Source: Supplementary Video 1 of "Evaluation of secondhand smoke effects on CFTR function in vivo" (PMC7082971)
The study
The authors expose wild-type (CFTR+/+) A/J mice to sidestream cigarette smoke or room air through a nose-only system for several weeks (5 in the text, 6 in the figure legends), with or without the antioxidant N-acetylcysteine in drinking water. They measure ion transport by the CFTR anion channel and examine the airway surface.

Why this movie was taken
It is the room-air control without N-acetylcysteine, one of four representative treatment-group videos. A freshly excised trachea is imaged by micro optical coherence tomography (µOCT), with the beam scanning lengthwise along the ventral surface. There is no dye or added particle: grey level is reflected light. Such images are used to measure the depths of the airway surface liquid and periciliary liquid, and naturally occurring mucus particles are tracked to obtain transport rate. Single panel, no labels; 229 frames, 512 by 590 pixels. Frame interval and scale are not given.

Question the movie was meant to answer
What do the liquid layers on the tracheal surface look like in an air-exposed mouse, and do native particles move along it, in which direction and how fast?

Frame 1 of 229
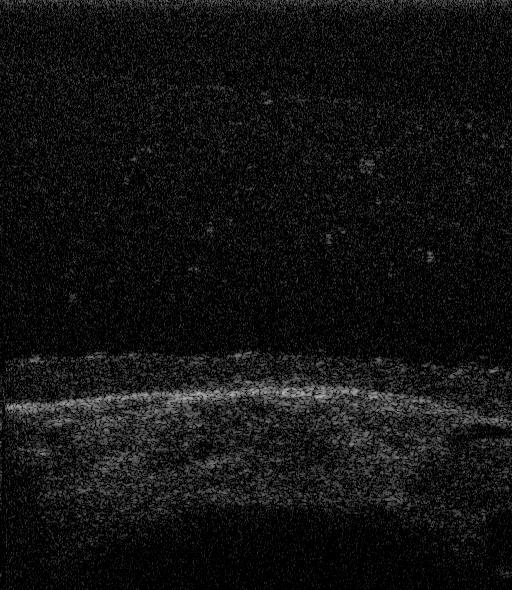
The mouse trachea clears itself with a ciliated epithelium under a thin liquid film. Ciliated cells beat within the periciliary liquid and, in living airways, carry the overlying mucus toward the larynx. CFTR, an apical channel, secretes chloride and bicarbonate that help hydrate this film, so impaired CFTR can leave it shallow and mucus sticky. This room-air control provides the baseline for smoke exposure, with native particles as transport tracers.

Here the unlabelled optical section cuts lengthwise through the ventral wall, with contrast from reflected light. The epithelium is probably the moderately scattering band between a patchy upper boundary and the strongly reflecting line beneath it, which would mark the basement membrane and underlying connective tissue. The short bright patches along the upper boundary may be ciliary tips or adherent mucus. The deeper, poorly reflecting zone could be cartilage or simply lost signal.

Above the epithelium, scattered reflective particles, probably mucus flecks or shed cell debris, sit at many heights in the weakly scattering lumen, suggesting they are suspended in liquid. A faint, broken line far above may be the air–liquid surface, which would make this pool several times deeper than the epithelium, but it is too weak to be sure. The periciliary layer is not clearly resolved, and one frame cannot reveal beating or transport.

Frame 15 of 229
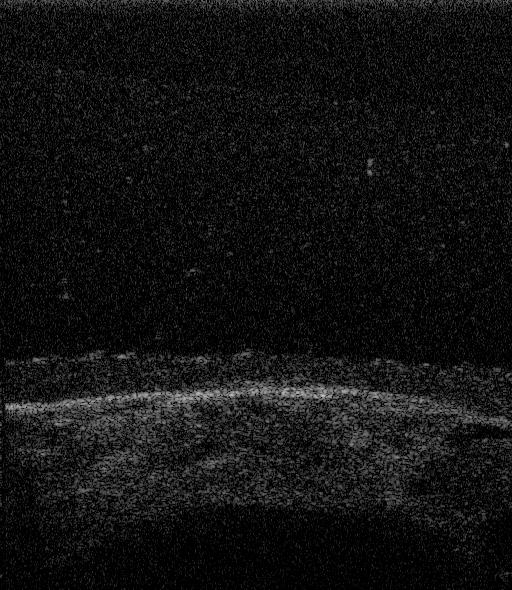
The ciliated cells are probably beating: short reflective patches along the epithelial surface brighten, vanish and reappear every few frames, while the basement membrane line and the tissue beneath hold still. That rules out whole-tissue motion and makes fixed, adherent mucus a less likely source of the patches. They probably arise where ciliary tips swing through positions that reflect strongly, although speckle contributes.

The liquid above already moves in two opposed layers. The large reflector high in the pool drifts slowly toward the farther end, and most particles at that height go the same way. Low in the pool, the particle near the nearer end creeps toward that end, and a fainter fleck closer to the cilia runs the same way several times faster. Particles about two to three epithelial thicknesses up hardly move. A stream that is fastest beside the cilia, with slower return flow above, is what beating cilia would drive in a deep pool. Which end faces the larynx is not marked.

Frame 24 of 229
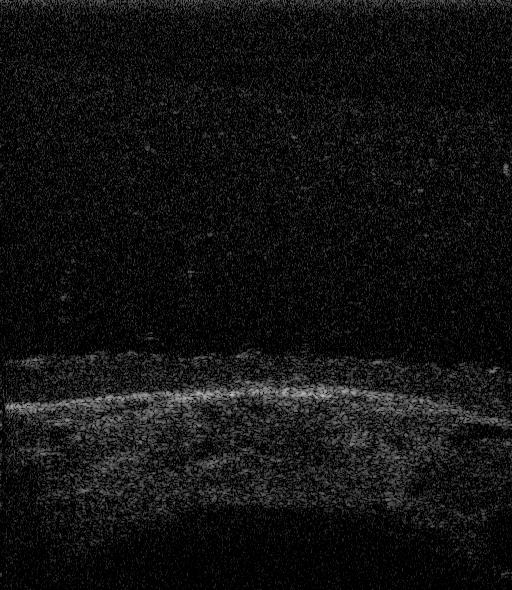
The cilia keep drawing the lowest liquid toward the nearer end while the upper pool returns toward the farther one. Every fleck that can be followed within one epithelial thickness of the surface goes toward the nearer end, and the one closest to the cilia moves about four times faster than the low particle above it. At mid-depth, two or three thicknesses up, particles barely shift, as expected where the two streams meet.

Higher up, the large reflector drifts steadily toward the farther end before it fades, and a newcomer near that end moves outward about twice as fast. Shared direction at this height supports a return current, which probably quickens toward the farther end. The fading still suggests that liquid also crosses the thin optical plane, although tumbling could change a particle's reflectivity.

The ciliary patches flicker over motionless tissue, and the epithelium and liquid depth show no change.

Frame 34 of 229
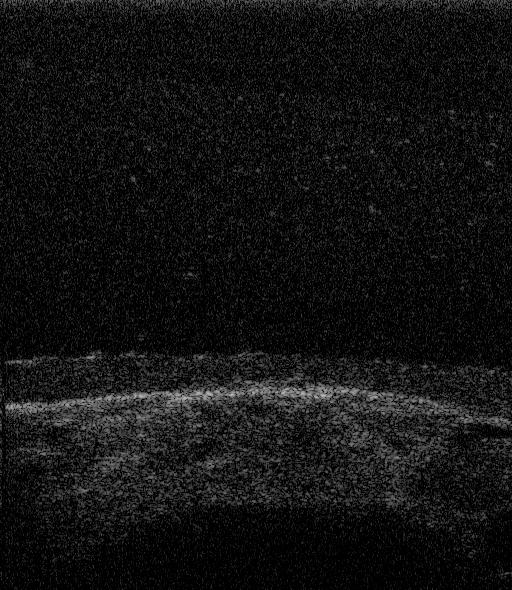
The cilia sustain a stream just above the epithelium, and the deeper pool flows slowly back over it. A bright fleck close to the cilia moves steadily toward the nearer end, covering about a fifth of an epithelial thickness in these ten frames, and particles one to two thicknesses up follow more slowly. Between two and three thicknesses up there is almost no motion along the trachea.

Above that level nearly every particle that can be followed edges toward the farther end, by only a few percent of an epithelial thickness in most cases. The reflector high at the farther end is lost as it moves outward, in step with this return flow. Speed that falls with height and then reverses fits cilia driving the bottom of a closed pool better than drift of the whole liquid.

Ciliary patches keep redistributing from frame to frame, and some recur near the nearer end, as repeated beating could produce. Epithelial thickness and pool depth show no clear change.

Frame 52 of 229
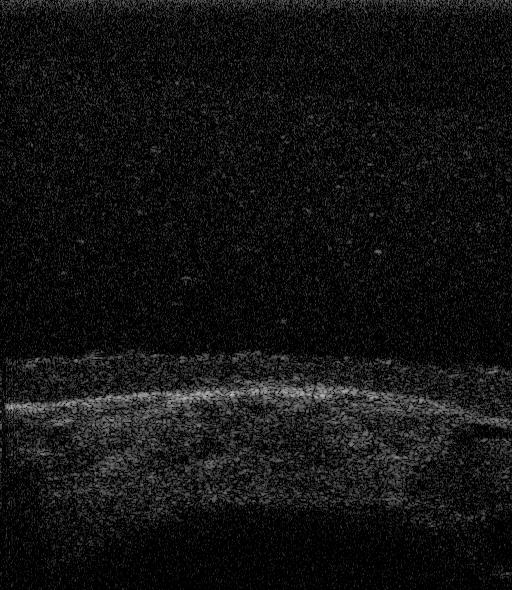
The opposed streams persist, and liquid from mid-depth appears to be joining the lower one. All followed flecks within one epithelial thickness of the surface, and nearly all up to two thicknesses, move toward the nearer end. A persistent bright particle near the top of this layer sinks as it edges the same way, as expected where return flow turns down into the ciliary stream.

An intense reflector that appears a little over two thicknesses up holds its place, so it probably sits at the reversal level. Above it, most particles drift toward the farther end at less than half the speed of the lowest flecks. Flecks along the faint upper line do not share this drift: the few that can be followed edge toward the nearer end. If the line is the air–liquid surface, the surface film is moving independently of the liquid beneath it.

Patches along the ciliary border keep changing over still tissue, as beating would produce, though speckle contributes. Epithelial thickness shows no clear change.

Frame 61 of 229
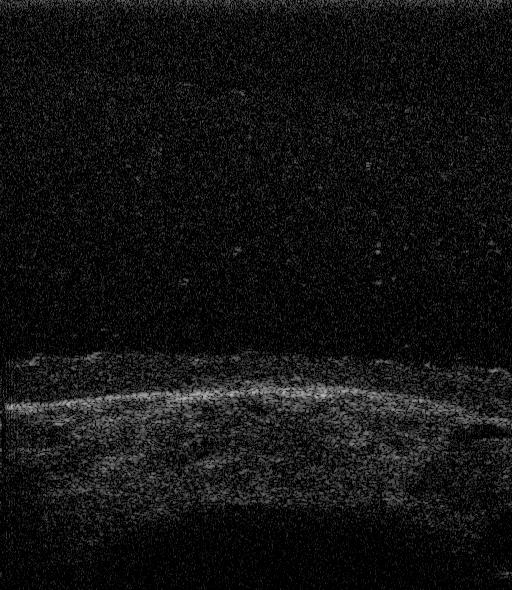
The ciliated cells appear to beat at fixed sites: reflective patches near the nearer end fade and then return in the same places, two of them several times, while the underlying tissue stays still. Recurrence at set positions fits cilia anchored to particular cells, although mucus tethered to beating tips could look similar.

The two streams continue. All low flecks that can be followed move toward the nearer end, while most particles above mid-depth drift toward the farther end. Two reflectors between them, a little over two epithelial thicknesses up, stay put lengthwise, marking the level where the flow reverses.

Near the farther end the upper pool starts to quicken: a paired reflector high there moves outward, and another particle below it speeds up. Flecks on the upper line go the other way, toward the nearer end, faster than before, so the surface film and the liquid below are moving in opposite directions. Epithelial thickness is unchanged.

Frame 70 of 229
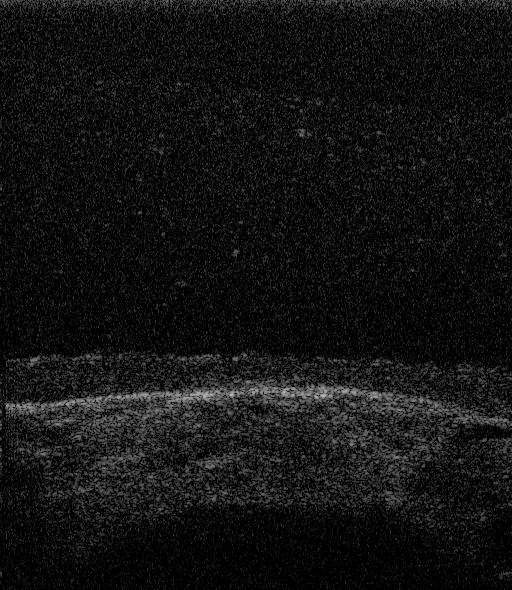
The upper pool is speeding up from the farther end, while the cilia still carry the lowest liquid the other way. High near that end reflectors move outward faster than before and are soon lost. By the end of the interval mid-depth particles that had held still also begin to edge toward the farther end, so added flow is reaching the reversal level. Close to the epithelium, a fleck in the nearer half still travels toward the nearer end at its earlier pace, with another above it creeping the same way.

Flecks on the faint upper line keep drifting toward the nearer end, against the stream below, so the surface film is probably not what pulls the upper pool along.

The two patches near the nearer end weaken, brighten together and dim again over still tissue, which strengthens the case for anchored beating cilia, though flecks of tethered mucus could do the same. Epithelial thickness is unchanged.

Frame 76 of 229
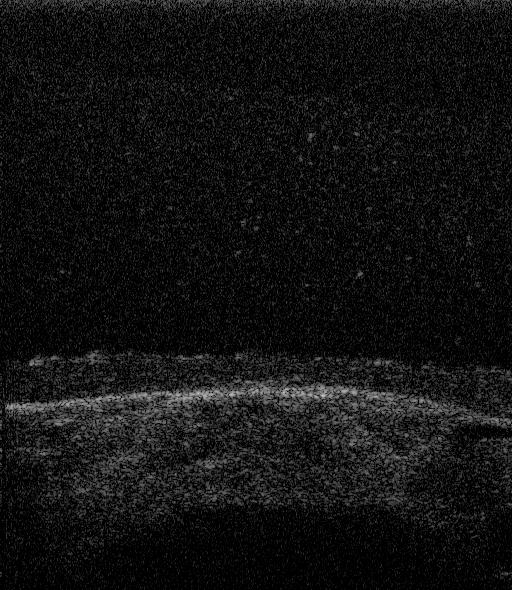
The liquid is surging toward the farther end, and the surge now overrides the cilia-driven pattern. The brightest high particle is still at first, then starts moving outward from about frame 73 and gains speed as it dims. Nearer the farther end, a stacked group of reflectors brightens and moves the same way. Its parts shift together, so it may be a mucus strand, although echoes from one strong reflector could look similar.

Mid-depth particles that had held still are carried outward too. The near-ciliary stream toward the nearer end slows, and one fleck about one epithelial thickness up stands still, as expected if added flow opposes ciliary drag there.

The tissue does not shift and the ciliary patches flicker as before, so neither a jolt of the sample nor a change in beating is evident. An outside disturbance, such as air movement or handling, or a mucus mass pulling liquid out of view are guesses. Epithelial thickness is unchanged.

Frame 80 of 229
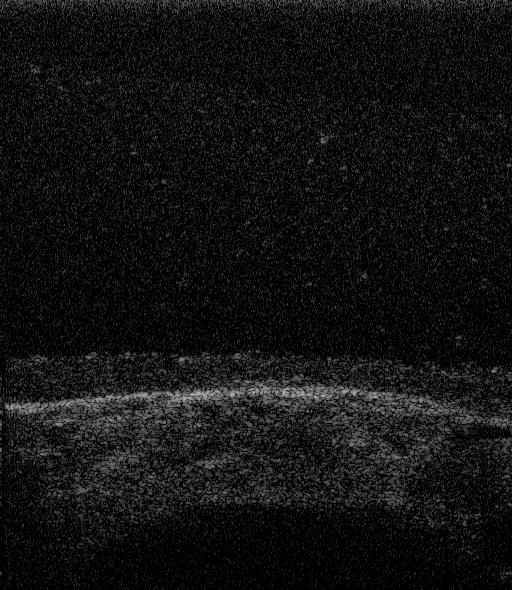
The surge is near its peak. The bright high particle advances toward the farther end by almost a third of an epithelial thickness in four frames, about twice its rate in the previous interval, and its fainter companion just below keeps pace. In the upper pool near the farther end, liquid moves about five times faster than its usual drift.

The flow reaches down to about one epithelial thickness above the surface. The mid-depth particles also move outward, at roughly a third of the bright particle's speed. A small reflector just above the epithelium stays put, where flecks usually run toward the nearer end. The likely reading is that beating cilia still pull this bottom layer one way while the surge pushes the other, so the two nearly cancel.

At the farther end, a ciliary-border patch brightens and persists for three frames, perhaps a caught mucus fleck rather than beating tips. Epithelial thickness is unchanged.

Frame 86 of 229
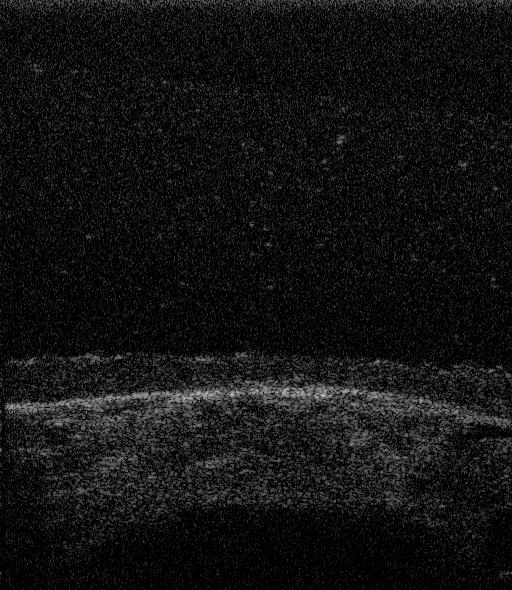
The surge has passed its peak but still carries most of the pool toward the farther end. The bright high particle and its companion keep advancing, somewhat more slowly than before. From frame 83, a reflector near the farther end, slightly lower, travels the same way faster than the bright one, and a fainter fleck beneath it nearly keeps pace, so the upper flow is quicker toward that end. A particle in the lower half there moves at less than half the bright particle's speed.

Just above the epithelium the balance is tipping back: the small reflector edges slightly toward the nearer end as it fades, as expected when ciliary drag again exceeds the fading surge.

A reflector beside the faint upper line, near the nearer end, now moves toward the farther end too. The surface film has therefore reversed, probably dragged by the liquid below it.

Ciliary patches still flicker over motionless tissue, with epithelial thickness unchanged.

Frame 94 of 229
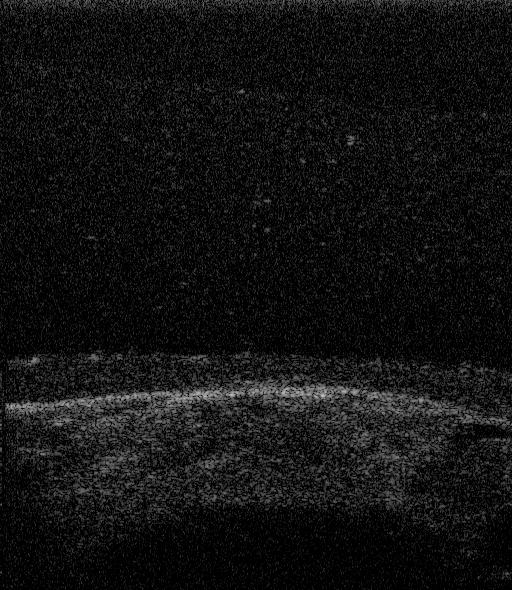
The surge is dying away and the cilia-driven stream is returning below it. The bright high particle still moves toward the farther end, but at about half its speed in the previous interval, with its companion nearly level. A small reflector on the faint upper line moves the same way at about half their speed. If the line is the air–liquid surface, a surface film or mucus skin is probably being dragged by the liquid beneath rather than driving it.

Mid-depth particles also still shift outward, more slowly. Within one epithelial thickness of the surface, flecks move toward the nearer end again, and most of those just above follow. The opposed layers therefore re-form as the added flow weakens.

Two ciliary sites near the nearer end brighten repeatedly, partly in alternation, over still tissue; this fits anchored cilia beating out of step, though sampling and speckle prevent reading their phase. Epithelial thickness is unchanged.

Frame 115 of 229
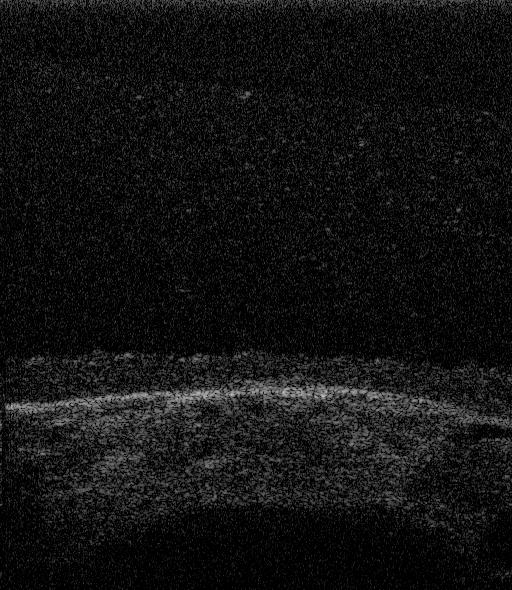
The pool has settled back into its slow two-layer circulation. The bright high particle keeps advancing toward the farther end but continues to lose speed, to about a third of its pace in the previous interval, before dimming. The reflector on the faint upper line travels about half as far, so slower movement at a surface film still fits.

Particles in the lower half of the pool, two to three epithelial thicknesses up, stop moving outward and nearly halt. Closer to the epithelium, two flecks in different parts of the section travel toward the nearer end at nearly the speed of the bright particle, in the opposite direction. The recovery of this stream without visible change at the ciliary border suggests that the cilia kept driving it throughout the surge.

New flecks at mid-height near the farther end suggest cross-plane supply. The ciliary border keeps flickering, and one small projection midway along recurs at the same site, compatible with anchored cilia or tethered mucus. Epithelial thickness is unchanged.

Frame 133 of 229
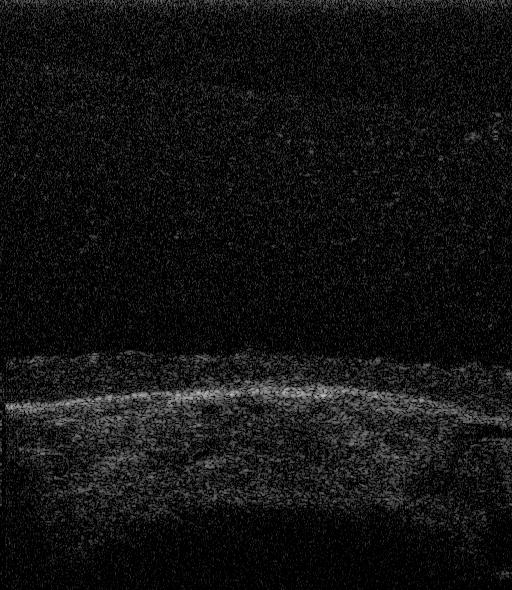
The ciliary stream and the return flow above it are both steady again. Several flecks within about one epithelial thickness of the surface, in the nearer half and near the farther end, all move toward the nearer end. Those near the farther end rise slightly as they go. Particles two to three thicknesses up barely shift, and almost all above that drift toward the farther end.

High near that end, several reflectors, one of them stacked, brighten by frame 130 and move outward together by frame 133, faster than the flecks below. They could be a mucus strand entering the optical plane, although echoes from one strong reflector could mimic the stack.

The reflector on the faint upper line edges only a little toward the farther end as it dims, so the surface there moves more slowly than the liquid beneath.

Ciliary patches keep changing over still tissue, some at familiar sites, as anchored beating cilia would produce. Epithelial thickness is unchanged.

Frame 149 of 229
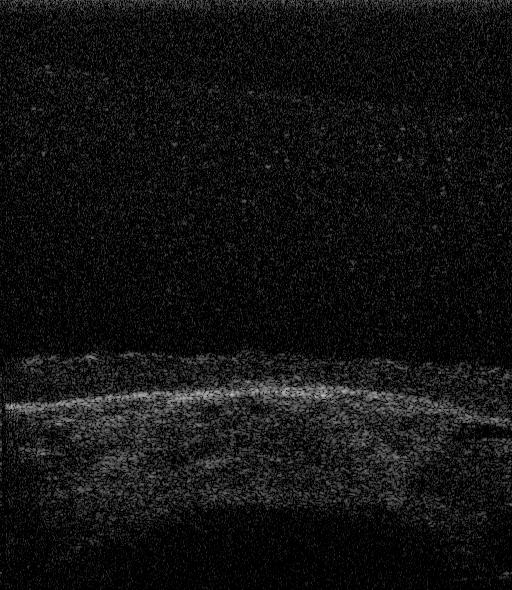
The pool shows its opposed flows clearly. Just above the epithelium, at least five separate flecks, most of them toward the farther end, travel toward the nearer end, each covering roughly a tenth to a fifth of an epithelial thickness. The lowest move fastest. Such agreement is what a layer dragged by beating cilia would show, and it is well beyond flicker.

High up, the stacked group keeps moving outward and leaves at the farther end by frame 141, while flecks slightly lower advance the same way more slowly. Particles in the level between, two to three thicknesses up, creep or stand still. Low liquid near the farther end rises a little as it goes, which suggests that the circulation is not confined to one plane or one simple loop.

The reflector on the faint upper line advances only slightly over the whole interval, so it may sit in a nearly immobile surface film. Ciliary patches still recur over motionless tissue; epithelial thickness is unchanged.

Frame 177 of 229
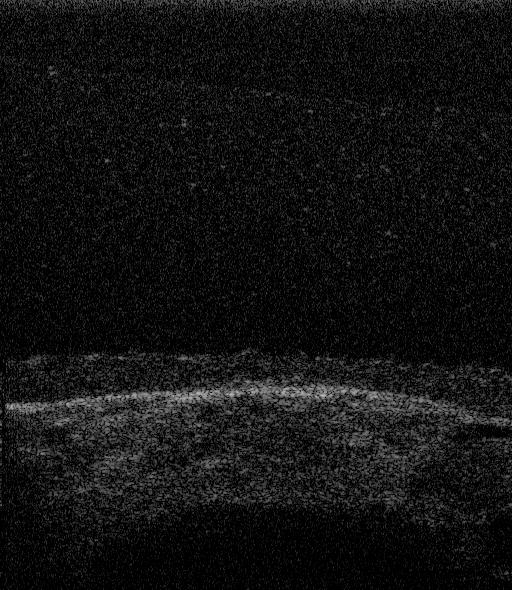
The two-layer circulation continues at a slow, even pace. All flecks followed within two epithelial thicknesses of the surface move toward the nearer end: one in the nearer half covers about a quarter of a thickness while sinking slightly, and others near the farther end go the same way. A particle near the reversal level hardly advances but rises a little, so liquid there is probably turning upward.

Almost every particle above moves toward the farther end. The stacked reflector that appears high up toward the nearer end, bright by frame 168, is among them and edges slowly that way, while flow is quicker toward the farther end. The reflectors on the faint upper line creep the same way more slowly than the liquid just below, so a sluggish surface film still fits.

One small projection on the ciliary border keeps returning at its site, which now favours a fixed ciliary tuft or anchored mucus. A patch toward the farther end brightens around frames 158 to 163, then fades. Epithelial thickness is unchanged.

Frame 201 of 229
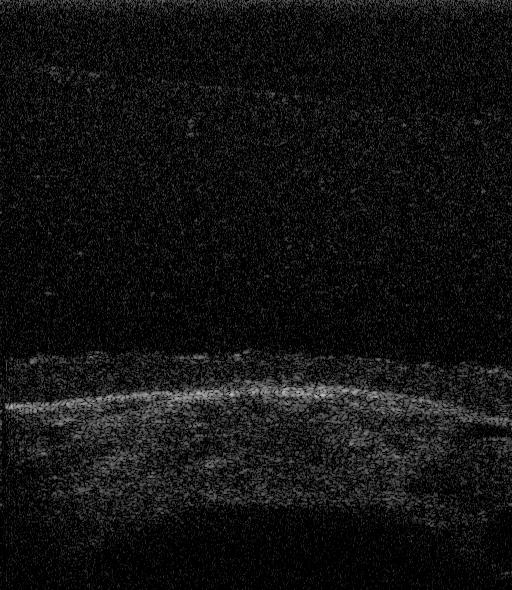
The upper pool carries material toward the farther end while the cilia draw the lower liquid back. The stacked reflector toward the nearer end dims and returns, edging outward throughout while its parts stay aligned, as a mucus strand carried in one slow stream would, though echoes remain possible. Flecks closer to the farther end move the same way about twice as fast, so the flow quickens along the section.

In the lower half of the pool, one fleck near the nearer end stays in the same place from about frame 189, at the level where the streams cancel. Below it, a group of flecks one to two epithelial thicknesses up moves toward the nearer end while sinking slightly, and all others followed at that height or lower go the same way.

Reflectors on the upper line barely shift, which fits a nearly immobile surface film. Patches along the ciliary border keep flickering, and the small projection midway persists. The upper line holds its position, so there is no sign of liquid loss; epithelial thickness is unchanged.

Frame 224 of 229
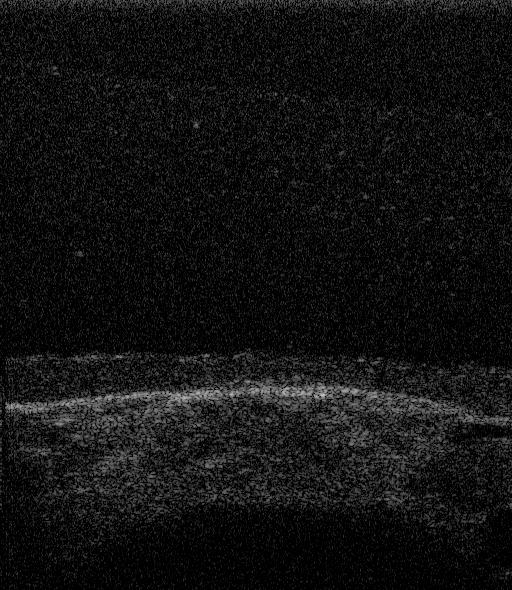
The opposed streams are still running. Low near the nearer end, a fleck keeps moving toward that end over most of the interval, and another closer to the epithelium follows the same course; all low flecks that can be followed agree in direction. Higher up, the stacked reflector creeps toward the farther end throughout, and flecks nearer that end go about twice as fast or more. A bright particle between these layers stays in place for the whole interval, as expected where opposing streams cancel.

The lower part of the stacked reflector dims by frame 224, perhaps as a mucus strand turns or partly leaves the plane. The brightest reflector on the upper line scarcely moves, still fitting a nearly immobile surface film.

Patches along the ciliary border change from one frame to the next, with familiar sites lighting again, as anchored beating cilia would produce, although speckle contributes. Epithelial thickness and the upper line are unchanged.

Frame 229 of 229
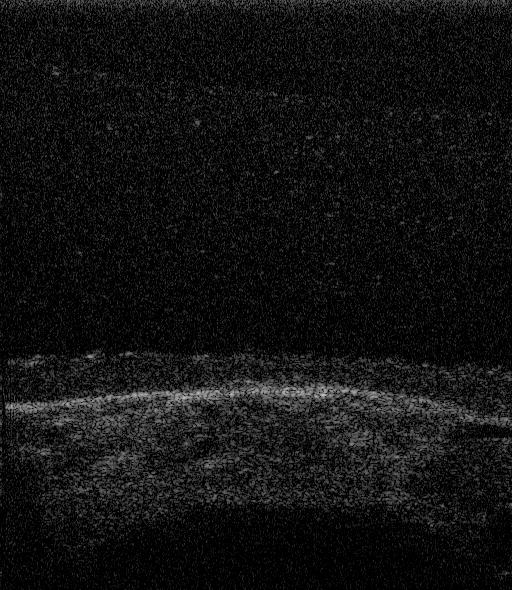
The ciliated cells stay active to the end, and the slow circulation above them shows no sign of stopping. Toward the nearer end, border patches brighten, tilt and fade from frame to frame over motionless tissue, and one lit at frame 225 is bright again in nearly the same place at 229. That fits anchored cilia seen at recurring points of their beat, although speckle contributes. The projection midway persists but is faint by the last frame.

In so few frames each particle shifts by less than its own width. Even so, a low fleck still edges toward the nearer end, most high ones edge toward the farther end, and the mid-depth particle holds its place while dimming. The upper line stays put, so there is no sign of liquid loss.

Over the whole movie, the liquid next to the cilia ran toward the nearer end and the upper pool returned the other way, interrupted by one surge around frames 73–95. Cilia-driven recirculation is therefore well supported, while direction relative to the larynx remains unknown.

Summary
Ciliated cells in the tracheal epithelium beat in the periciliary liquid and, in living airways, sweep mucus toward the larynx; CFTR helps hydrate that liquid. Here reflective patches along the epithelial border flicker from the first frame to the last over motionless tissue, probably because cilia keep beating. The pool above them circulates in two layers for most of the movie. Within about two epithelial thicknesses of the surface, particles move toward the nearer end, fastest beside the cilia (roughly 0.5–0.9 of an epithelial thickness in 50 frames). Flow is close to zero two to three thicknesses up, and higher particles drift back toward the farther end, more quickly near that end. A stream fastest next to the epithelium, with slower return above, is best explained by ciliary drag in a closed pool. Once, the pool surges toward the farther end: the upper liquid near that end quickens from about frame 53, the surge spreads through the pool from about frame 73, peaks around 76–82 at about five times the usual upper speed, and fades by about 100. The near-ciliary stream stalls meanwhile and then recovers. Epithelial thickness shows no visible change.

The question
The movie answers this largely, in relative terms. A liquid pool lies over the epithelium, ending at a faint upper line that is probably its air–liquid surface; the other three movies of the set show a similar smooth limit over much shallower pools. Here it is roughly six times deeper than the epithelium, perhaps including residual handling fluid. The periciliary layer is not clearly separated, so its depth cannot be read. Native particles do move, in opposite directions at different heights, so a single transport rate depends on which particles are chosen; the near-ciliary ones are the best measure of ciliary drive. Without scale or frame interval there is no absolute speed, and without a marked larynx neither direction can be called normal clearance.

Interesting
First, the surge and the surface film. Before it, the few flecks that can be followed on the upper line edge toward the nearer end (about frames 26–72), against the liquid just below. During it they reverse, then creep toward the farther end more slowly than the liquid beneath. The surface may carry a mucus or surfactant film that is dragged rather than driving. The tissue does not shift during the surge, so a jolt of the sample is unlikely, but air movement, handling or a mucus mass out of view cannot be told apart. Confidence is high for the surge, low for its cause and moderate for the film. Repeating the recording in a sealed humid chamber, and with ciliary beating arrested, would test both.

Second, border patches recur at fixed sites, including one midway projection. Border fluctuations are enriched at rhythms of about one cycle in three to four frames, and several sites show this strongly, unlike the tissue beneath. At the 32–40 frames per second typical of such instruments (PMC3553101) this would be about 8–14 Hz, near the 8.9 Hz measured in submerged mouse trachea (PMC2654158), but the frame rate here is not given and faster beating could be aliased. The patches may mark anchored ciliary tufts or tethered mucus. Confidence is moderate for fixed sites and rhythm, low for identity. Faster imaging, mucolytic treatment, and acetylated-tubulin and MUC5B staining at those sites could separate them.

Third, a narrow, poorly scattering slit lies just beneath the presumed basement membrane near the farther end in frames 1, 52, 86, 149 and 229. It could be a blood or lymphatic vessel, a gland duct or a tissue gap. Its persistence is clear, its identity a guess; registered histology with CD31 and LYVE1 staining would help.

